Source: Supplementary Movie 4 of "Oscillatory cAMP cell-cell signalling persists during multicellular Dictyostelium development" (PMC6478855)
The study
The authors express an Epac1-based FRET sensor in the social amoeba Dictyostelium discoideum to follow intracellular cAMP in living cell populations during starvation-induced multicellular development, in wild-type cells and in signalling mutants.

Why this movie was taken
It tests the part played by the aggregation-stage adenylyl cyclase AcA, the enzyme that makes cAMP. The cells are a mutant with a temperature-sensitive AcA (tsAcA), carrying a low level of the sensor, filmed as an early aggregate on agar. During the film the temperature is raised from 21 °C (permissive) to 28 °C (restrictive); the frame of the shift is not marked in the two frames seen. The single greyscale panel is a FRET ratio image (465/525 nm emission); a higher ratio, presumably shown brighter, means more cAMP. Frames are 30 s apart, about 225 min in total, 10x magnification. No clock or scale bar is visible in the two frames seen.

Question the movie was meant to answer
How does the cAMP signal behave in space and time at 21 °C and at 28 °C in cells with temperature-sensitive AcA?

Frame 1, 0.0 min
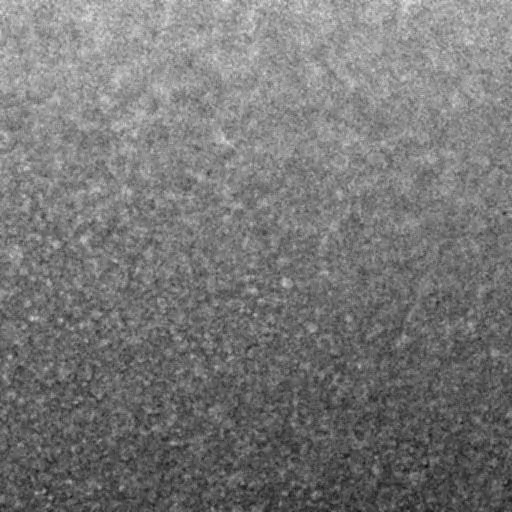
Starved Dictyostelium amoebae coordinate their gathering by relaying cAMP. From other work, extracellular cAMP binds the receptor cAR1, which signals through G proteins and CRAC to activate AcA. The new cAMP is partly secreted and excites neighbouring cells, then receptor adaptation and phosphodiesterases (RegA inside, PdsA outside) end the pulse. Repeated every few minutes, this cycle sends waves through the population, and cells chemotax toward their source. The Epac1 sensor reports the intracellular side: cAMP binding opens it, lowers FRET and raises the 465/525 ratio. Here AcA itself is heat-sensitive, so warming to 28 °C should disable it within an already developing population. If AcA drives the waves, they should fail; another cyclase, such as AcrA, might instead sustain some cAMP.

At this moment the cells form a dense, near-continuous population, with fine cell-scale mottling in the ratio and no sharp wavefront, spiral or distinct aggregate border. The ratio falls smoothly from one side of the field to the other. That could be a broad cAMP wave caught in passing, but uneven illumination could produce the same slope, and only later frames can separate them. The cells are presumably still at 21 °C with working AcA, though one frame cannot show whether they are pulsing.

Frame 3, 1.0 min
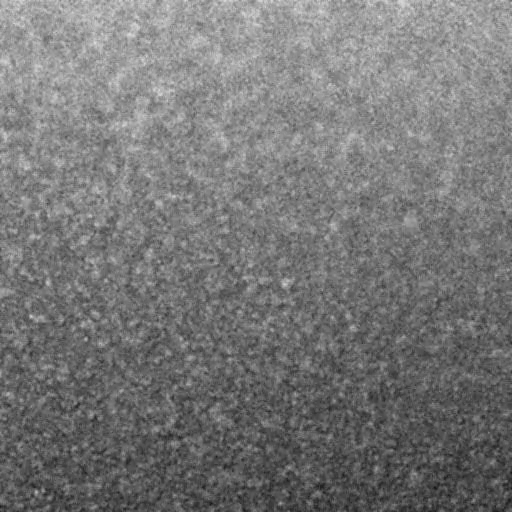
The population shows no propagating cAMP pulse over this minute. The side-to-side slope in the ratio keeps its place and steepness, whereas relay waves in wild-type aggregation fields typically travel a few hundred micrometres per minute and would probably have shifted visibly by now. This weakens the earlier idea of a passing wave and favours a fixed optical gradient, though a very slow or standing difference in cAMP is not excluded.

At the scale of single cells, the mottling reshuffles between frames without any coordinated direction, while a few bright spots, including one near the centre of the field, stay put. Cell movement may contribute, but the sensor is expressed at a low level, so much of this is probably measurement noise rather than individual cells firing.

The quiet does not mean AcA is off: pulses come several minutes apart, so the cells could simply be between waves, or their oscillations could be too weak to see here.

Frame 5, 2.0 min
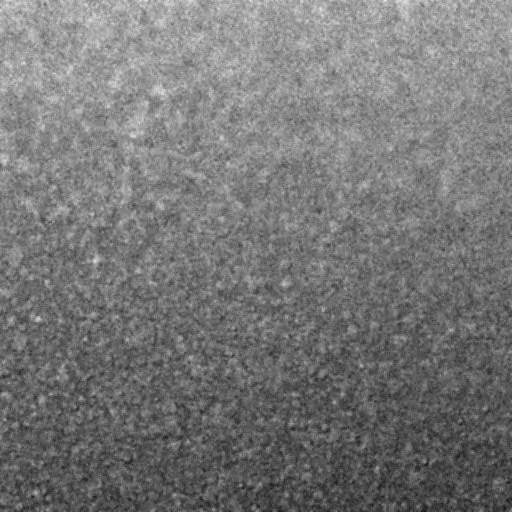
The population still shows no coordinated cAMP pulse. Over this minute no band of cells raises its ratio and passes the signal to its neighbours, nor does the whole field rise together, as it might if the cells fired in synchrony. The side-to-side slope stays in place for a second minute, which further favours an optical cause over a travelling wave.

Single cells give no clear sign of firing either: isolated bright points appear in one frame without recruiting cells around them, no more than the flicker between neighbouring frames. The spot near the centre of the field persists. A relay pulse would normally peak and decay within a few minutes, so this is more probably an abnormal or unusually bright cell or clump than a pacemaker, and nothing spreads from it.

Two minutes is still less than one typical wild-type cycle of about five to six minutes, so AcA activity remains untested.

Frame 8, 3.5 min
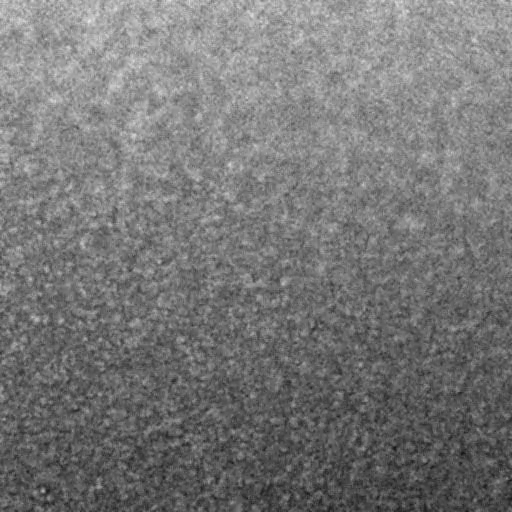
The cells still relay no detectable cAMP wave. Over these 90 seconds, no band of raised ratio crosses the population and the field does not rise or fall as a whole; the side-to-side slope also holds.

The closest thing to a local signal is a patch about the size of one or a few cells, on the higher-ratio side of the field. It brightens at about 2.5 min, stays bright at 3.0 min and has faded by 3.5 min without its neighbours following. That could be a brief cAMP rise too weak to trigger AcA in surrounding cells, or cells still refractory to the signal. A bright cell moving through focus or sensor noise is just as plausible, so I would not call it a pulse. The spot near the centre remains and still recruits nothing around it.

At 3.5 min the recording is still shorter than a typical wild-type cycle, so a quiet interval between waves remains possible.

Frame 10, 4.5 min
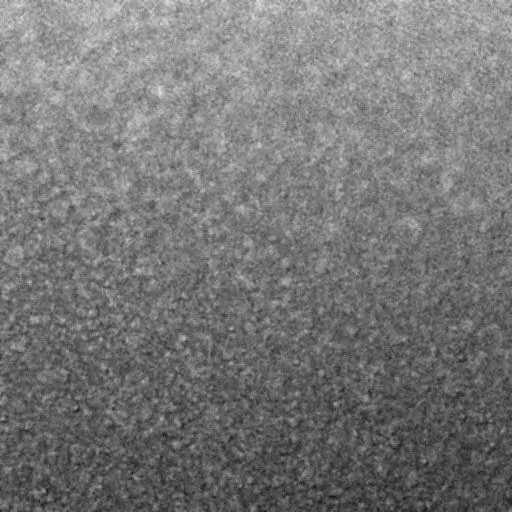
The population remains without a visible cAMP relay. No band of cells raises its ratio and passes the signal on between 3.5 and 4.5 min, and the field shows no clear rise or fall as a whole. If AcA is active at the presumed permissive temperature, the cells are either between pulses or producing cAMP changes too small for this weakly expressed sensor to resolve.

One patch a few cells wide, on the side away from the small transient patch noted earlier, keeps a slightly raised ratio for the whole minute without recruiting its neighbours. Its persistence makes pure frame-to-frame noise less likely, but a local clump of cells or uneven sensor signal would explain it as well as sustained cAMP. Other small bright patches come and go like the surrounding flicker.

The record now approaches one typical wild-type cycle, so the next few minutes should be more telling.

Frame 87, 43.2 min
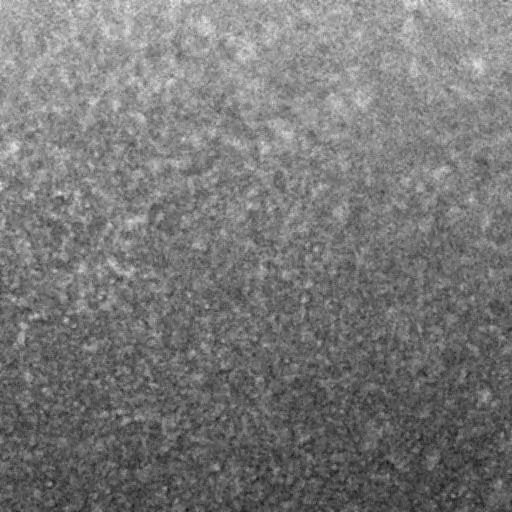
The cells begin to pulse near the end of these roughly 39 minutes. Until about 30 min no group rises and falls in a regular rhythm. From about 36 min, neighbouring cells in the lower half of the field brighten together at roughly 36 to 37 and again at 40 to 41 min, an interval of about 4 to 5 min. These first pulses are weak and local: other parts of the field are not in step, and no front crosses the whole population. A repeated rise at this spacing fits receptor-driven AcA activation followed by adaptation, so AcA is probably working and the cells have probably just become excitable enough to relay.

The ratio pattern has also become patchier, with short bright streaks and patches several cells across. Some last a minute or more: a pair stays bright from about 38.7 to 39.7 min and is hard to find by 41.2 min. Such patches may be small groups sharing a cAMP rise, or cells starting to clump. The overall slope persists unchanged, which strongly favours a fixed optical cause over a passing wave.

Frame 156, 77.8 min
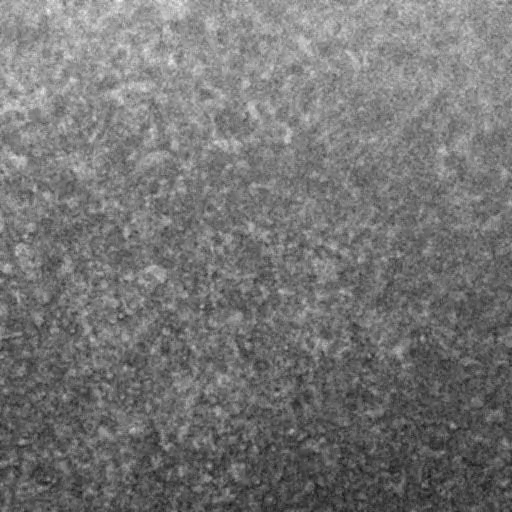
The cells now relay cAMP as a regular train of waves across the whole field. Since 43.2 min the ratio has risen and fallen together at about 45.7, 51.2, 55.7, 60.8, 65.8, 70.8 and 75.3 min, a period near 5 min, strengthening up to about 60 to 70 min. In other work, synchronized cAMP oscillations in early aggregation have a period of 5.6 min [PMC6345914]. The rhythm shows that AcA is working, because AcrA is not known to be driven by the receptor loop that produces such pulses.

The waves have a source. Each starts among cells in the lower half of the field and reaches the cells near the middle and right edge 1 to 2 minutes later. In the pulse of 73 to 77 min, the lower group lights first at 73.3 to 74.3 min, the rest of the field follows by 74.8 to 75.8 min while the source is already falling, and by 77.8 min the source is rising again. Cells toward the opposite, upper-left edge also fire early, so a second centre probably lies at or beyond that edge.

The cells have begun to respond. Around the lower source they drift inward, while those near the top move the other way, toward the second centre. This opposing movement is what chemotaxis into two territories would produce, and drift of the whole view would not.

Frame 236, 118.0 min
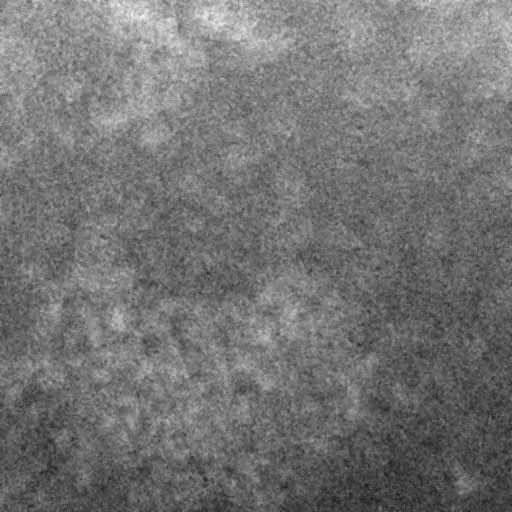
The population is gathering into a mass that still pulses, faster than before. Ten more pulses pass through the lower territory after 77.8 min, the last two at about 113.5 and 116.5 min, and their spacing shortens from about 4.6 min to 3 to 3.5 min. Waves that reached the whole field up to about 95 min weaken elsewhere after 100 min and survive mainly in the lower mass, with weaker ones toward the upper edge. AcA is therefore probably still active at 118.0 min. In other work the period also shortens as loose mounds form, to about 2.5 min [PMC6345914]; warming could speed the cycle too, and the moment of warming is unknown.

The cells stream inward while this happens. From about 70 to 120 min they converge on the lower mass from all sides, fastest at 90 to 110 min, and those nearer the opposite edge move away from it. The smooth, duller zone between is probably ground that both groups have vacated, the border between two aggregation territories. The mass itself brightens steadily, as more sensor-bearing cells pile up there.

The mottling has softened since about 100 min. Cells piling up above the focal plane or focus drift could explain that, but neither hides the pulses, which appear in the average over many cells.

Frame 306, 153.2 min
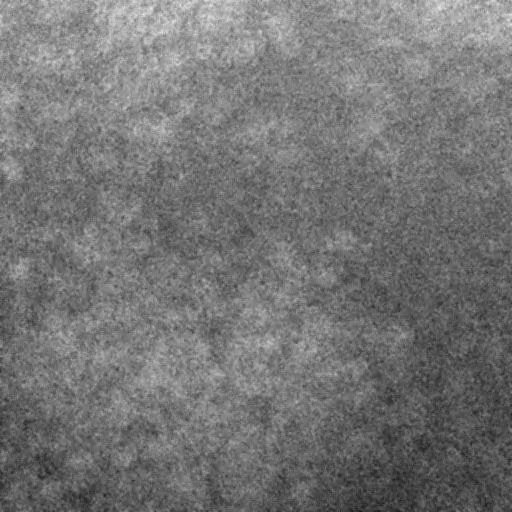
The cells lose their cAMP waves in this interval. The mass fires a few more times, at about 120 to 121 and 123 to 124 min, with a last weak flash near 126 min in parts of it. These late pulses no longer rise evenly; one side of the mass fires after another, so the signal may be circulating around it. From about 128 min to 153.2 min no region pulses at all, a silence long enough for about seven cycles at the last rhythm. The ratio of the mass also dips between 125 and 130 min and then recovers, which may be the fall after the last pulses or a change of focus.

Such an abrupt stop is what losing AcA at 28 °C should do: without its receptor-driven bursts, cells cannot amplify and pass on a pulse. The shift is not marked, so that it came shortly before is an inference. Blur alone is a poor explanation, since the pulses at 110 to 124 min were plain in an already soft image.

Inward movement stops at the same time. After about 130 min the texture around the mass creeps slowly outward instead, so cells may be relaxing from the aggregate once the attractant pulses end, though defocus makes this less certain. The mass stays bright, which reflects the gathered cells more simply than steady cAMP, perhaps from AcrA.

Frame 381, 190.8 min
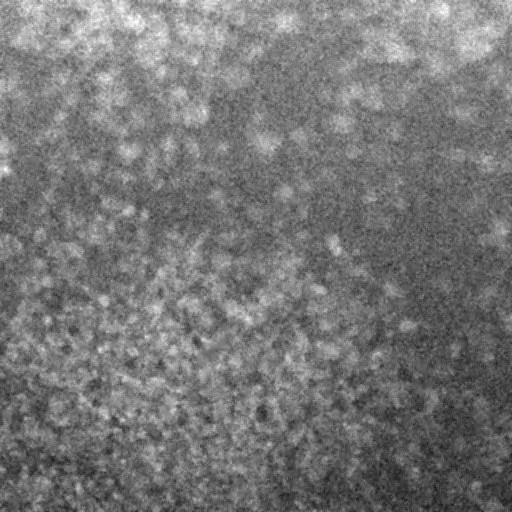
The cells remain without any cAMP wave, and they now show how the population is organised. No region pulses between 153.2 and 190.8 min, more than ten cycles at the last rhythm, and the clearer image toward the end makes hidden waves less likely. A few slight brightenings, such as those near 161 and 166 min, occur in every part of the field at once, including the cell-poor margin, so they are probably changes in illumination rather than cAMP. The long silence supports loss of AcA relay at 28 °C.

The mass in the lower half resolves into many closely packed, cell-scale units between about 165 and 190 min. Toward the higher-ratio side lie looser clusters, separated by a smooth zone that probably holds few cells in focus. This supports reading the territory as a cell mass rather than a patch of steady cAMP. The gradual sharpening means that much of the softness at 118.0 and 153.2 min was cells out of the focal plane. They may be settling back toward the agar as a heaped aggregate flattens, or the focus itself may have recovered.

Units in the mass keep shifting and changing neighbours, so the cells remain motile, but they no longer stream inward; what little net movement there is around the mass is outward.

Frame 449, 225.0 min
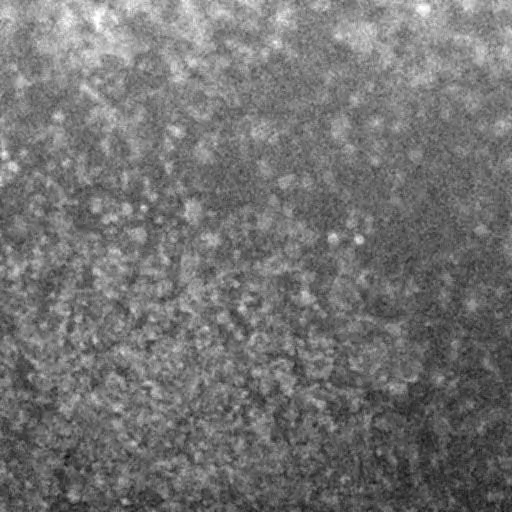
The cells end the record still motile but with no cAMP relay. No region pulses between 190.8 and 225.0 min although cells are well resolved; a travelling wave a third as strong as those near 70 min should have stood out if the sensor still responds equally. The silence has now lasted almost 100 min. Two compact bright spots at the mass's edge stay put over the last few minutes and recruit no neighbours, so they are more probably rounded or unusually bright cells than pacemakers.

The aggregate is loosening. Since about 190 min the mass has lost nearly half of its extra brightness over the early population, become finer-grained and its margin less distinct, with no compaction into a mound. Units swap places mostly without a common direction, with a slow net drift outward on the side facing the emptier zone. Without periodic cAMP from AcA, cells would lack the attractant that drew them inward at 70 to 120 min, so dispersal is the likely reading, though settling and sharper focus could add to it.

The contrast with the strong wave train of 45 to 126 min fits AcA driving the pulses and failing at 28 °C. The ratio cannot show whether steady cAMP, perhaps from AcrA, remains.

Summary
Starved Dictyostelium cells relay cAMP: the receptor cAR1 activates AcA, secreted cAMP excites neighbours, and adaptation and phosphodiesterases end each pulse. Here AcA should fail at 28 °C. For about 30 min the dense population shows no rhythm. Weak local pulses begin near 36 min, and from about 45 min waves sweep the whole field every 5 min. They start in the lower half of the field and reach the far cells 1 to 2 min later; a second centre probably lies toward the opposite edge. From about 70 to 120 min cells converge on the lower mass and others move away toward the second centre, leaving a thinned zone between. The period shortens to 3 to 3.5 min as the waves become confined mainly to the mass. Pulses stop at about 126 min and do not return. Inward movement stops with them, and later the mass loosens without rounding into a mound. The image softens gradually from about 100 min and sharpens again from 165 to 190 min. The fixed side-to-side slope is probably optical.

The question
With AcA presumably working at 21 °C, cAMP rises in periodic, travelling waves that organise aggregation: about seventeen pulses between 45 and 126 min, accelerating from about 5 to 3 to 3.5 min. Afterwards, presumably at 28 °C, the waves are gone for almost 100 min, even where cells are sharply resolved. A wave a third as strong as those near 70 min should have been seen if the sensor responds equally. In the paper's film of the parent strain Ax2 at both temperatures (Supplementary Movie 5), the period also shortens, from about 7.5 to 3 min, but pulses continue to the end. Heat alone is therefore unlikely to silence the cells, and the loss fits a need for AcA. The shift is unmarked in both films, so the delay between warming and silence cannot be given. The ratio is uncalibrated, so steady cAMP, perhaps from AcrA, cannot be judged. A marked shift and background-corrected ratios would settle both.

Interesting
First, directed movement ends with the waves while random movement continues. Inward flow is strong at 90 to 110 min, gone by 120 to 130 min and slightly outward afterwards. The AcA pulses probably steer cells rather than power them. I am confident of the change in flow, less of the late outward drift, part of which falls in the blurred period. Track sparsely labelled cells through the shift, and test whether applied cAMP pulses restore inward movement.

Second, the mass gives up nearly half of its extra brightness between 190 and 220 min. Continued AcA relay may be needed to hold an early aggregate together, or the heap may simply be settling into focus. My confidence is moderate. Follow its height, then return the cells to 21 °C and see whether waves and compaction resume.

Third, the last pulses, at about 118 to 126 min, seem to circulate around the mass rather than spread from a point. A rotating wave could set the faster rhythm, or failing AcA could leave cells firing out of step. My confidence is low, with only two or three turns. Faster imaging of a sharply focused aggregate would show whether rotation precedes the loss.

